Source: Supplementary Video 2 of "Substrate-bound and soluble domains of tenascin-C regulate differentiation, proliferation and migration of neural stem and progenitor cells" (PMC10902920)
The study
The authors give pieces of the extracellular matrix protein tenascin-C (fibronectin type III domains fused to a human IgG Fc fragment) to mouse neural stem/progenitor cells, either coated on the dish or dissolved in the medium, and test differentiation, proliferation and migration.

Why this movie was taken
It is the example for the coated CD domains (25 µg/ml), one of four coated domain combinations compared with poly-L-ornithine alone. The cells come from dissociated neurospheres of embryonic day 13 mouse cortex, plated on poly-L-ornithine-coated wells in medium with EGF, FGF2 and heparin (proliferation conditions). Single panel, greyscale transmitted light. Green is not a fluorescent marker: it is the manual tracking overlay of migrated distance. Filming began about 2 h after seeding; the paper states one picture every 6 min for 96 h. The file has 961 frames but only about 481 distinct, so the real step between distinct images is unsure. The paper used 0.645 µm per pixel; whether this holds for this file is unsure. No scale bar or clock is visible.

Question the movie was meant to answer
Do cells on coated CD move, and how far, over the filming period?

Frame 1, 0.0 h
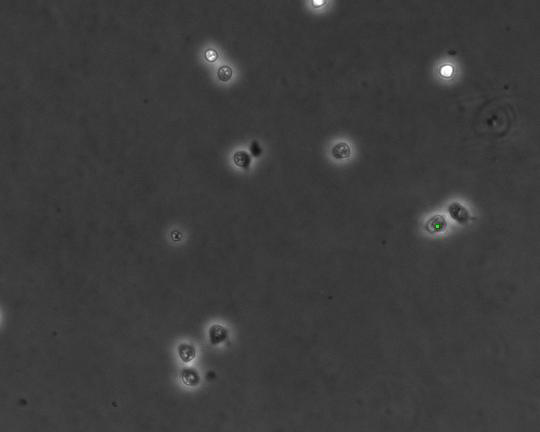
These are embryonic day 13 mouse cortical neural stem/progenitor cells, taken out of neurospheres as single cells and small groups. EGF and FGF2, with heparin supporting FGF2 signalling, keep them in a proliferative state. In the embryo, such cells sit in a ventricular niche whose matrix contains tenascin-C, a large glycoprotein that can either support or resist adhesion depending on which domains a cell meets. To move, a cell must extend an actin-driven process, grip the surface, pull its body forward by actomyosin contraction and release its rear, so grip that is too weak or too strong stalls it. Here poly-ornithine offers nonspecific electrostatic attachment, and the coated CD domains, fused to Fc, may add a receptor-mediated cue. The movie asks whether cells travel on this mixture.

About 2 h after seeding, the cells have settled but barely spread. Most bodies are still compact and round, with granular interiors, and only the partner of the tracked cell shows a clear short process, probably an early probe of the coating. The smooth, very refractile cells are probably loosely attached or dying. Cells are sparse, so long-range crowding should matter little, although several touch a neighbour. The tracked cell carries only its starting mark; no migration can be judged yet.

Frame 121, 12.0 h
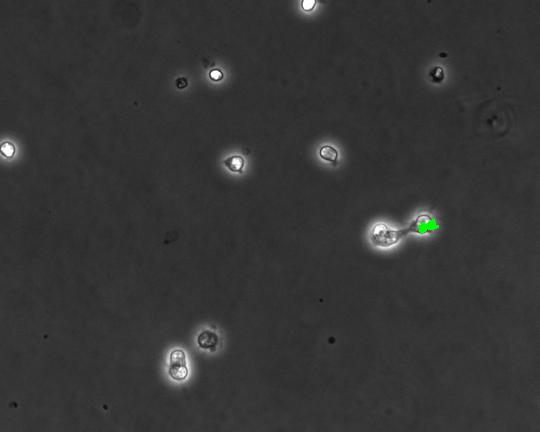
The cells have gained enough grip to probe the coating, but few turn probing into travel. Several single cells extend short processes that withdraw or reappear on another side while the body stays put; probably protrusions form but adhesion or polarity is too unstable to pull the body forward. The tracked cell also shuttles locally, and its small net shift largely matches drift of the whole field.

Its partner is the mover: between 6 and 10 h it seems to pass around the tracked cell and reach a newcomer on the other side. That newcomer settled by 2 h and swept a process around before contact. By 12 h the partner and newcomer are closely packed, and a process bridges to the tracked cell. Neighbour contact may guide or anchor this movement.

Several rounded, refractile cells collapse into dark remnants by 6 h, probably dying. The newcomer was equally refractile yet attached, so brightness alone does not mark death.

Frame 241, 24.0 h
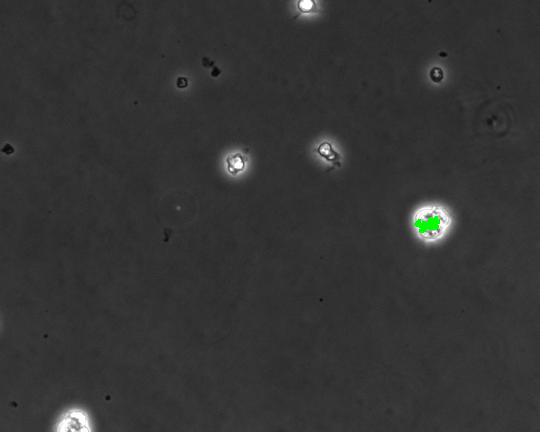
The progenitors now favour gripping one another over spreading on the coating. The partner and newcomer close on the tracked cell by 14 h, probably drawn in along the bridging process, and the group is compact by 16 h. It then stretches behind a new process with a splayed tip at 18–20 h, but pulls back into a ball by 24 h without travelling. The tip probably grips, while the process cannot haul the joined bodies; cadherin-like adhesion may hold them together.

A second group does travel. A pair meets a darker neighbour and forms a trio by 16 h, creeps away, then covers several cell diameters after 20 h while nearby debris stays put, so stage drift is not the cause. Short processes at 22 h suggest crawling, but a loosely held cluster could also be rolled by fluid.

Single cells still probe in place, and two more refractile cells collapse into dark remnants, probably dying.

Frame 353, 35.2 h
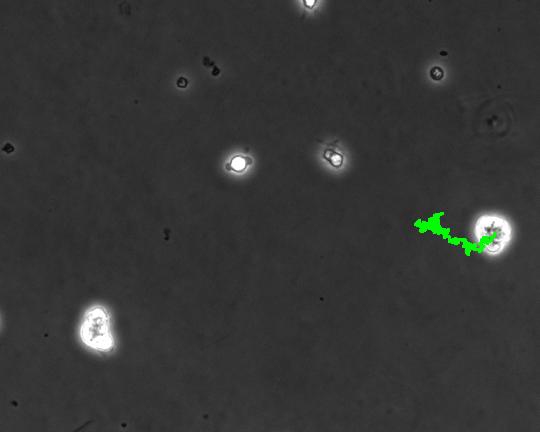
The progenitor groups now turn grip into travel, while single cells still do not. The tracked group, which had pulled back into a ball, lingers until about 28 h, then moves more than one group diameter away from its partners' old meeting place, fastest between about 29.6 and 31.5 h. Fixed dark remnants rule out stage drift.

The other large group, probably the earlier traveller, shows how this may work: it extends a long, splayed-tipped process at 29.6 h, and by 31.5 h its body has shifted that way with the process gone. The tip probably anchors while actomyosin hauls the joined bodies. This makes fluid-driven rolling less likely, at least for that step. It then reverses, so its polarity is short-lived, and it wanders rather than following a lasting cue.

Both groups stay rounded, suggesting cell–cell adhesion still outweighs spreading. Two nearby smaller units keep changing outline almost in place. Cell overlap hides any divisions.

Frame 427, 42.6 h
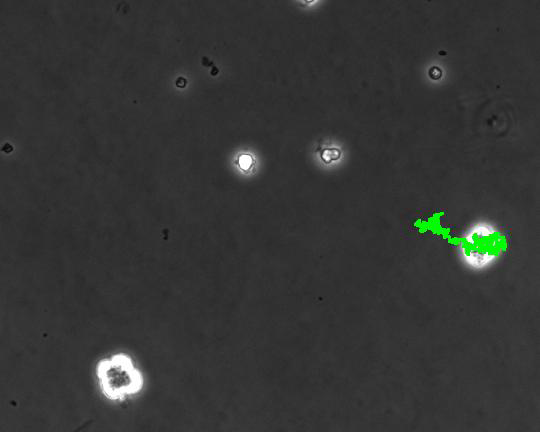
The progenitor groups stay motile, but their movement keeps losing direction. The tracked group finishes its outward run at about 35.7 h, then shuttles back and forth within about one group diameter, so its path folds into a dense knot instead of lengthening. Probably its cells keep gripping the coating and pulling, but on different sides in turn, so no single front lasts.

The other large group gains a partner. A separate ball enters from the field edge by 36.2 h, touches it by 36.4 h, and by 36.6 h the two form one lobed mass with dark, splayed processes beside the new junction; by 36.8 h this is a smooth oval. They therefore met and aggregated rather than split, probably through cell–cell adhesion, and no cell fusion is shown. The mass lies at the field edge by 37.7 h, is out of view at 40.1 h, and a large lobed cluster returns, moving about one diameter inward between 41.4 and 42.6 h. It is probably the same unit; its lobes are likely individual cells bulging out. Debris stays put, but no hauling process is seen on this return, so crawling is inferred.

The two smaller units still reshape almost in place.

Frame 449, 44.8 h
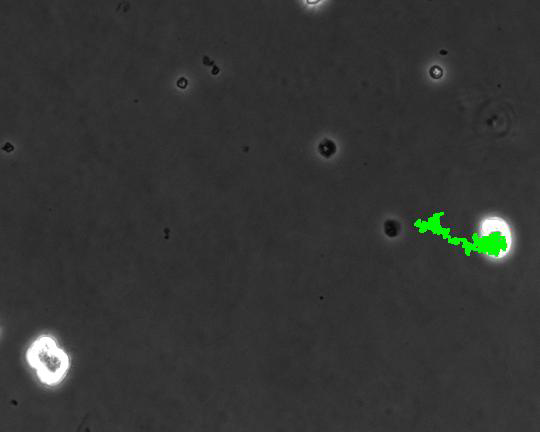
The two small units that had been reshaping in place now probably die. The one nearer the tracked group throws out a long, thin process by 43.0 h, several body widths long and reaching old cell remnants at 43.2 h, plus shorter processes on other sides. By 43.4 h the long process lies in a new direction, past its neighbour, and by 43.6 h it is gone. Its body never follows, so a long reach alone does not produce travel; the quick swing suggests a tip that held poorly. The body rounds, then turns dark by 44.8 h, probably because its membrane failed and it lost refractility.

Its neighbour shrinks to a small, very refractile ball by 43.0 h and is dark by 43.4 h. The process reaches past it only as it darkens, so contact probably did not start the death. It then moves toward the tracked group in bouts, pausing at about 43.8–44.2 h, without visible processes. This is probably a detached corpse carried by fluid, so displacement alone does not prove crawling.

The large lobed cluster moves the opposite way, about one and a half diameters net, which argues against a shared current. A short process at 44.1 h points roughly along its coming path, supporting traction. The tracked group only shuttles locally.

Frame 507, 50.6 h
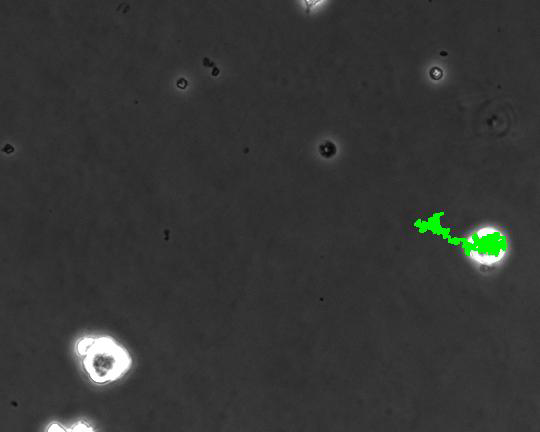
The progenitor groups keep moving without a lasting front, and the tracked group has probably captured a corpse. The dark body that was gliding toward it reaches its margin by 45.8 h, then stays lodged there while the group rocks within less than a diameter. Sticky corpse membrane or a live cell's grip could hold it. It looks smaller and fainter by 50.6 h, perhaps from breakdown, cover by the group or engulfment.

The large lobed cluster jumps more than a diameter by 45.8 h, partly backtracks, lingers, then covers over a diameter inward after 49.6 h. At 48.6 h it bears two processes on opposite sides, a splayed one inward and a straight one toward the field edge. Only the straight one remains at 48.8 h, and by 49.2 h the body has shifted nearly half a diameter toward it, which fits traction on that tip. The inward run comes later and has no clear leading process, so the front was again short-lived. The cluster's lobes keep rearranging, and its outline grows from roughly 2,000–2,200 to 2,700 square pixels over this interval, so proliferation, recruitment or spreading may add to it.

A rounded unit enters by 46.7 h and is gone by 49.6 h, while fixed remnants rule out drift; crawling and rolling both remain possible.

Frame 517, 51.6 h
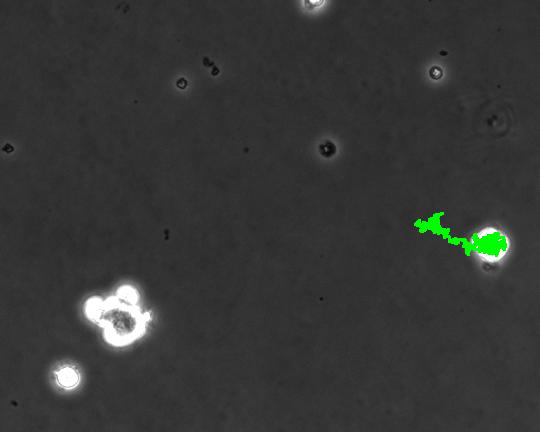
The large progenitor cluster makes another short run, then stalls and rearranges. It moves most of a diameter inward by 51.1 h while fixed remnants stay put, then gains little more. At 51.0 h a thin, straight process trails behind this run from a tapered cell at the rear, and it is gone by 51.2 h; it is probably a rear attachment stretched and then released, not the front that pulled. Round lobes bulge and sink back within about a quarter hour; two stand out by 51.6 h, with a small ragged protrusion on another side. Probably member cells round up and shift within a cohesive aggregate, pulling in competing directions, though whole-cluster rotation could also turn lobes into view.

A single round, very refractile cell or tight unit enters behind it and covers about two of its own diameters between 51.4 and 51.6 h. No hauling process shows, so weak attachment and rolling remain as plausible as crawling. Two bodies sat at that edge earlier, but whether they separated is unclear.

The tracked group only rocks in place. The lodged corpse is plain again at 51.6 h, so its earlier fading was more likely cover by the group than completed engulfment.

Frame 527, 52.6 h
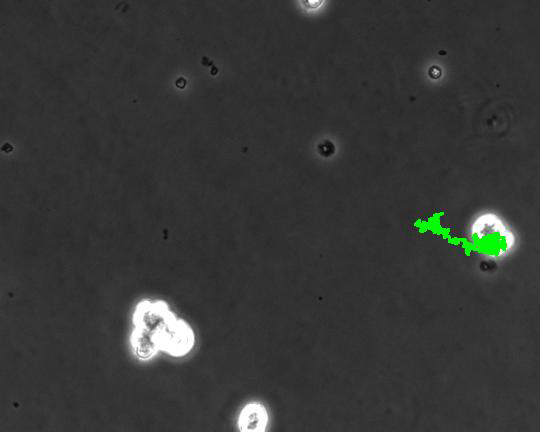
The large progenitor cluster still converts little of its internal motion into travel. Its member cells keep trading places: one round cell hangs out on a narrow neck at 51.8 h, is back against the mass by 51.9 h, and a different arrangement of lobes follows, ending as three lobes at 52.6 h. This fits weakly spread cells held by cell–cell adhesion and pulling against one another, though rotation could contribute. The net gain is under one diameter, with no hauling process visible.

The single refractile cell reverses and leaves the field by about 52.3 h, while another rounded unit enters from a different side. Their differing paths argue against one shared current, but not against local rolling.

The tracked group rocks, then shifts by about a third of its diameter away from the corpse and pushes out a side lobe. The corpse does not follow, so my earlier reading of capture looks weak: it probably sticks to the coating and was merely covered at times.

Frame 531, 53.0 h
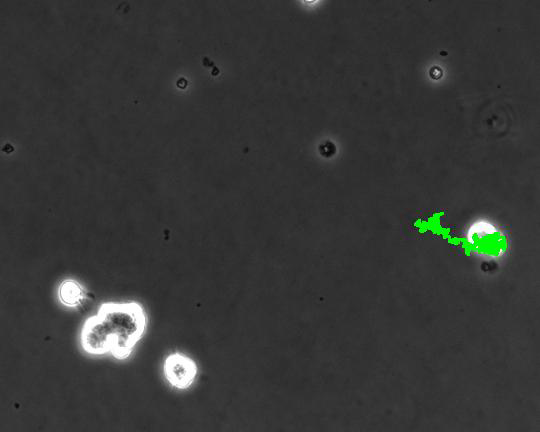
The progenitor units now converge, but traction is supported for only one of them. The large cluster reverses and moves most of a diameter back the way it came, while its lobes repack from three into a stretched, then curved mass. Its cells probably still hold together while pulling in changing directions.

A round refractile cell enters ahead of it by 52.7 h, perhaps the one that left earlier, and comes the opposite way. By 53.0 h it bears several fine processes on the side facing the cluster, with dark material near their tips, so it is probably alive and gripping. They point only partly along its path.

The rounded unit behind the cluster covers about two and a half of its own diameters without a clear process. That is fast for crawling, so rolling remains likely. Attraction by secreted factors or chance could explain the convergence; no contact is clear yet.

The tracked group draws its side lobe back in and only rocks, while the corpse stays put, consistent with its sticking to the coating.

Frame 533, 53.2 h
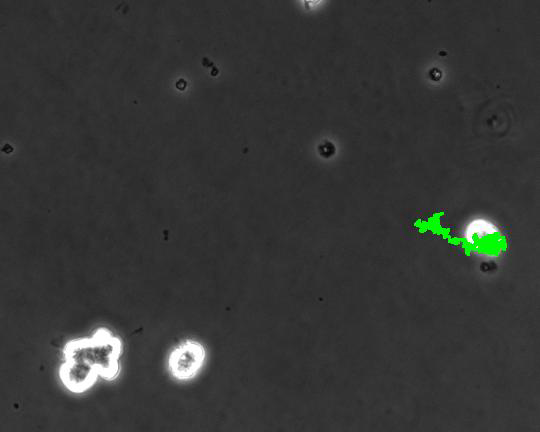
The large cluster has probably taken in the single refractile cell, through cell–cell adhesion like that which seems to hold its members together. That cell, less than its own width away at 53.0 h, no longer stands alone, and the cluster now carries a small round lobe on the side facing away from its travel. The joining itself was not seen: the lobe could be an old member bulging out, and the single cell, which travelled fast before, could have left the field.

The cluster also moves about two-thirds of a diameter, again back toward where it came from, while fixed remnants stay put. Thin dark strands lie on two sides, one trailing and slightly detached. They may be processes or retraction remnants, but neither clearly leads the move, so traction remains inferred.

The rounded unit behind becomes oval and shifts less than half its diameter, not following the cluster, which weakens the idea of mutual attraction. The tracked group barely moves.

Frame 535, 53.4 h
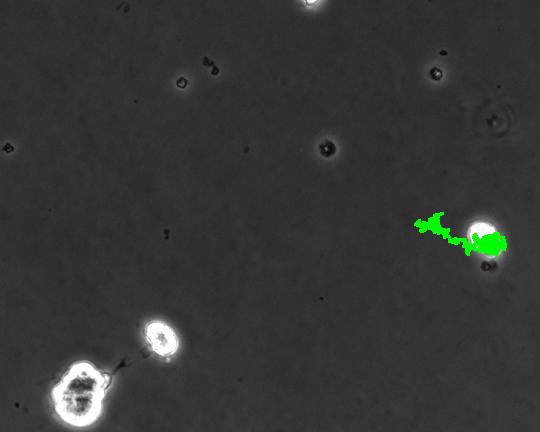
The large cluster extends a clear process, but its tip does not hold it in place. The process now runs from a clear bulge on the cluster's margin to a dark, splayed end aimed at the oval unit, yet the cluster moves about half a diameter largely the other way. The strand I called trailing or possibly a remnant at 53.2 h was probably this same process, because a strand on that side has moved with the cluster while debris stayed put. The tip therefore probably grips weakly or slips, acting as a probe or trailing extension rather than an anchor.

The cluster's lobes also draw into a compact oval, consistent with cell–cell adhesion and contraction.

The oval unit shifts nearly its own diameter and shows short, dark material on the side facing the cluster, probably a process, which makes pure rolling less likely. The two bodies stay about equally far apart and no bridge is clear, so attraction remains unsupported. The tracked group barely moves.

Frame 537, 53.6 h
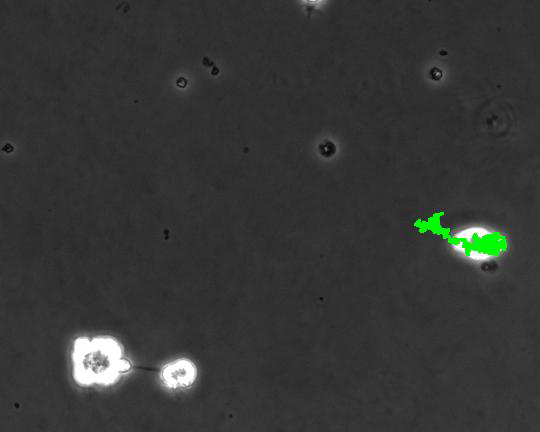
The large cluster has now probably linked to the oval unit, with the process that ended short of it at 53.4 h becoming a thin, straight strand between the two bodies. The strand still springs from the clear marginal bulge, probably a single member cell, and its splayed tip is no longer visible; its straightness suggests tension. The cluster moves about two-thirds of a diameter and the unit about one of its own in nearly opposite directions, while their centres draw closer by about a sixth. They therefore swing around each other more than they reel together, perhaps pivoting on a tether while gripping the coating weakly. This revises my view that attraction was unsupported: contact may now pull them together, though overlap without adhesion is possible.

The tracked group stretches into a spindle about one and a half times its former length, extending back along its old path while the corpse stays put. This could be renewed polarity or just member cells rearranging. A unit at the field edge puts out a short process.

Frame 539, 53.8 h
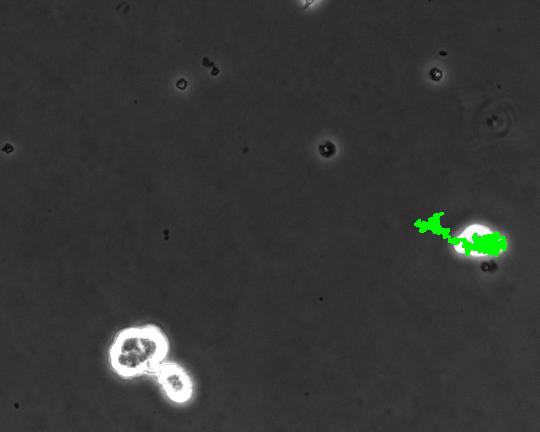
The large cluster and the oval unit are now drawn together, probably because the strand shortened and pulled them into contact. Their centres close by about 40%, the strand disappears, and the small marginal cell it sprang from now lies wedged at the junction. The cluster does most of the moving, about 0.8 of its diameter, while the unit shifts only about a quarter of its own and elongates roughly along the line between them, as if under tension. The unit was therefore probably the better anchored body, with actomyosin contraction in the process hauling the weakly gripping cluster; the cluster crawling by itself, while the process slackened, would look similar. This strengthens the case for adhesion at the tether and shifts my 53.6 h reading from mainly pivoting to reeling in, though the pair's axis still rotates. Contact is clear, but the two remain distinct, so fusion is not shown.

The tracked group partly rounds up from its spindle, keeping a tapered end toward its old path, without travelling.

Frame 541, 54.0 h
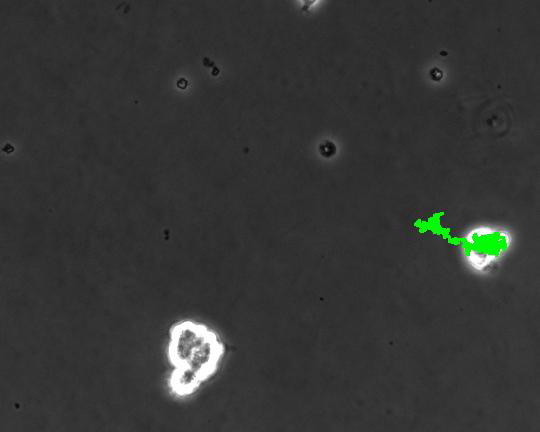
The large cluster and the former oval unit now behave as one aggregate, probably because cell–cell adhesion is widening their first contact. The small junction of 53.8 h becomes a broad seam, with the unit probably surviving as the small lobe, although a member cell could have taken that position while the unit was absorbed. The cluster moves about one diameter while the lobe shifts much less, so it swings past its partner. This fits the unit being the better anchored body, but passive rotation could contribute. A short, dark process now projects from the cluster's leading side, so new traction may also help; its formation was not seen, and it could have followed the move. Internal boundaries remain, so the cells have aggregated, not fused.

The tracked group withdraws its tapered end, rounds up and bulges over the corpse, partly covering it. The spindle therefore did not become a lasting front; the renewed contact could be adhesion or simple overlap.

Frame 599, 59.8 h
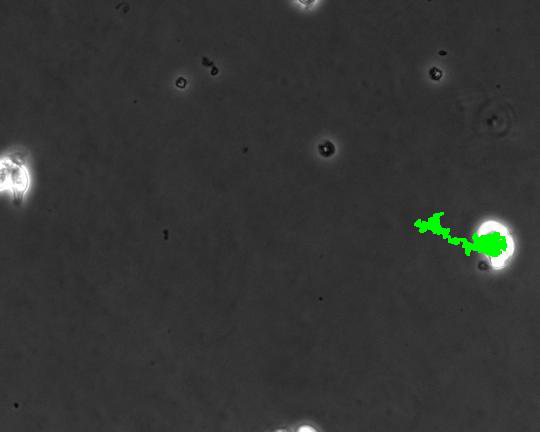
The large aggregate keeps changing direction, sheds a dying cell and makes a process that probably gains real grip. It almost leaves the field by 55.0 h and returns by 55.9 h as a compact mass in which the former small lobe is no longer distinct. A process with a splayed tip grows out by 56.4 h. Its tip stays nearly fixed until about 57.0 h while the body rocks behind it, then the body closes in by about half a diameter by 57.4 h and goes on over the border on roughly the same side. An anchored tip and actomyosin pulling would explain this, better than the slipping tips seen earlier.

A round member cell bulges from the aggregate at 56.8 h, turns granular at 57.0 h and separates by 57.4 h as a pale, swollen body with dense contents, among small dark fragments. This is probably membrane failure and blebbing in a dying cell; it then glides steadily away and leaves by about 58.8 h. Members of a group are therefore not all protected.

A ragged unit with a tapered process lies over a remnant at another border by 59.8 h. Both borders are occupied at once at 59.0 and 59.8 h, so it is probably a second group, not the old aggregate.

The tracked group elongates away from the corpse at 57.9 h, then rounds up with little net displacement. The exposed corpse again stays behind, so the renewed contact at 54.0 h was probably mainly overlap.

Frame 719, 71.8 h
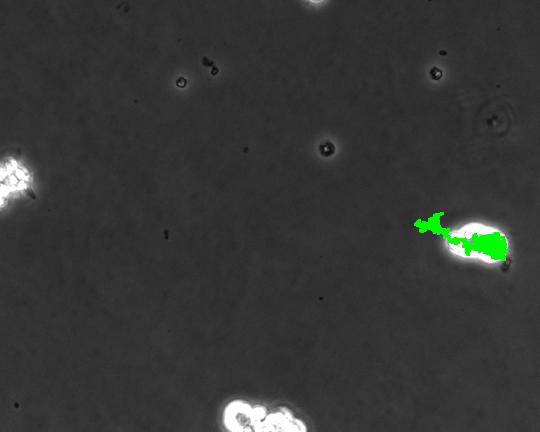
The tracked group repeatedly repolarises without travelling far. A lobe bulges over the corpse's side at 61.8–63.8 h and is replaced by one on the opposite side at 65.8 h; the group broadens by 67.8–69.8 h, then stretches back along its old path by 71.8 h. Its rear barely moves, so this is mainly elongation, probably because adherent cells rearrange and pull without a stable shared front. Its outline is about a third larger than at 59.8 h. Proliferation under EGF and FGF2 could contribute, but spreading or reorientation could too, and no division is visible.

Living groups now unseat dead material. After the lobe has covered the corpse, its place is bare by 64.2 h; faint dark matter shows along the group's margin, and a similar dark body is exposed on the other side from 70.2 h, about half a group diameter away. The group probably dragged it, so my view that the corpse stays stuck to the coating no longer holds. At a field border, the unit that lay over a long-fixed remnant at 59.8 h moves off by 60.6 h, and by 61.2 h that remnant is gone as well, probably stuck to the moving cells.

Groups at two field borders come and go, and both show many-lobed masses by 71.8 h. This fits cohesive aggregation, growth or both, but their identities are uncertain.

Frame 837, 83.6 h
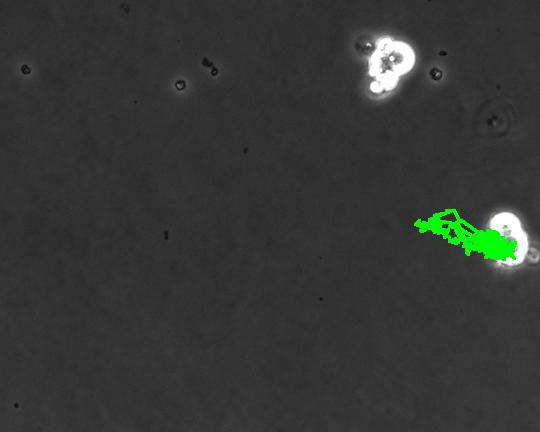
The tracked group now turns its elongation into travel, but its polarity still reverses. It moves back over its old path by 73.8 h, with a short dark process on the advancing side, then returns by 75.7 h. After lingering, it goes out again by 79.7 h and comes back about one and a half diameters by 81.6 h. Fixed remnants rule out drift. The stretch at 71.8 h was therefore probably the start of a run. Actomyosin traction probably drives these runs, with competing member cells taking over the front, though little spreading is seen. Its corpse keeps its new place through at least 80.2 h while the group leaves, so its sticking to the coating is firm but breakable. The group ends two-lobed, without clear further growth, with a small pale body beside it.

Large many-lobed aggregates cross the field and move corpses. The one at the border at 71.8 h travels in and out again by about 73.6 h, bearing several splayed processes at 73.0 h; a dark body trails behind it and then stays fixed, as if dropped. Another, or the same one, enters by 81.6 h, passes over a remnant fixed since 44.8 h at 82.6 h, and leaves that place bare by 82.8 h, so capture is now well supported. Dark bodies then ride on it, changing sides from image to image. The aggregate therefore probably tumbles as it moves, making rolling likely for this fast travel, perhaps beside crawling.

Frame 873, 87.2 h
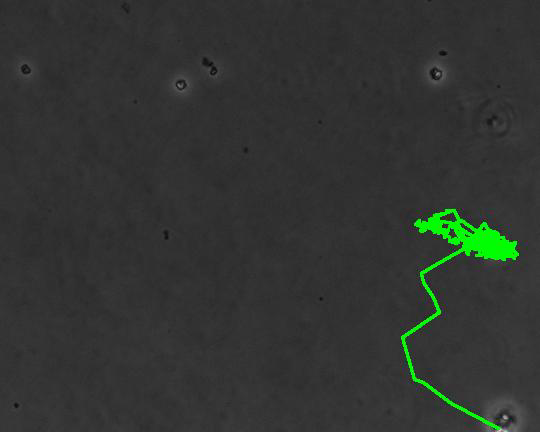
The tracked group joins the many-lobed aggregate, ending its long local shuttling. The aggregate lingers until about 85.2 h, loses one dark body that moves off by itself, then approaches quickly, close to one of its own diameters every 12 minutes. It touches the tracked group at 85.8 h, and by 86.0 h the two form one long mass with a round lobe, pale cells and flanking dark bodies. By 86.4 h this is a compact ring more than a diameter away, probably drawn together by cell–cell adhesion. Its outline is about a third larger than the aggregate alone, so most cells of both groups are probably in it, partly stacked in depth.

The mass then leaves the field by 87.2 h, covering about four of its own diameters in roughly an hour, while fixed remnants stay put. Dark bodies, probably dead cells, ride before and behind it, so sticky contact is strong enough to tow them. Probably joining gave it fewer anchors relative to its bulk. No hauling process is seen and this is faster than the tracked group's earlier runs, so rolling or fluid may contribute as much as traction; this late stretch of track cannot be credited to crawling alone. One of the carried dark bodies is still visible at the border where the mass goes out.

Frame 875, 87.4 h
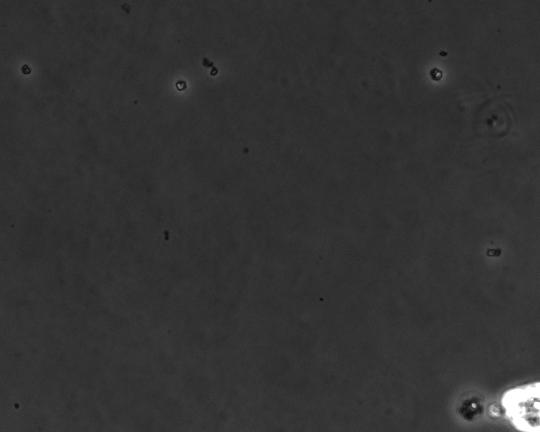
A large, compact aggregate now lies at the field corner beside the place where the tracked mass went out, so that mass has probably skirted the border and come partly back into view within about 12 minutes. The dark body and small pale cell strung out behind it match those the mass carried, which makes a different group less likely, although the track has ended. Its bright, smooth margin fits cells held tightly to one another and barely spread on the coating.

The dark body moves inward about one and a half of its own diameters while other remnants stay put, with the pale cell between it and the aggregate. Probably the aggregate pushes or tows it through sticky contact; no hauling process is visible, so rolling or local fluid remains possible.

With the overlay gone, a small two-part dark body is exposed at the tracked group's old site. It is probably the corpse or another remnant the group left behind, which means the mass did not carry off all its attached debris.

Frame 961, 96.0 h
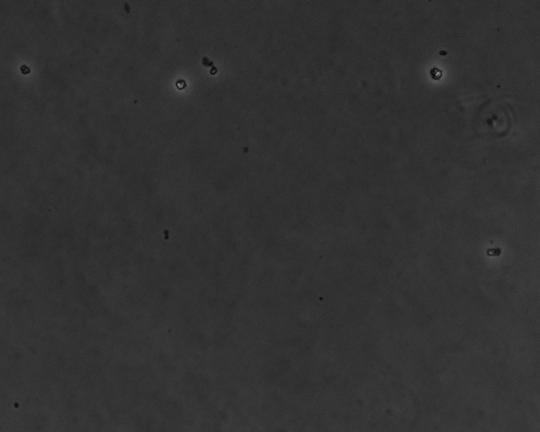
The live progenitors have left this field, and what remains is probably only dead material held on the coating. The dark body and the pale cell are out of view by 87.6 h, when only the aggregate's edge still shows at the side border, and nothing of it is left by 87.8 h. They leave together, which fits the aggregate carrying its neighbours through sticky contact. No comparable group returns in any later image up to 96.0 h.

The remnants, including the two-part body at the tracked group's old site, keep their shape and place for over eight hours. None extends a process, so even the refractile ones are probably dead, bound perhaps electrostatically to poly-ornithine. With no living group to disturb them they stay put, so the corpses moved earlier were probably shifted by the groups that passed over them rather than released by the surface. Cohesive living groups broke free of the coating and moved on. Their displacement shows mobility on coated CD, but not how much was crawling, and this movie alone cannot show that CD caused it.

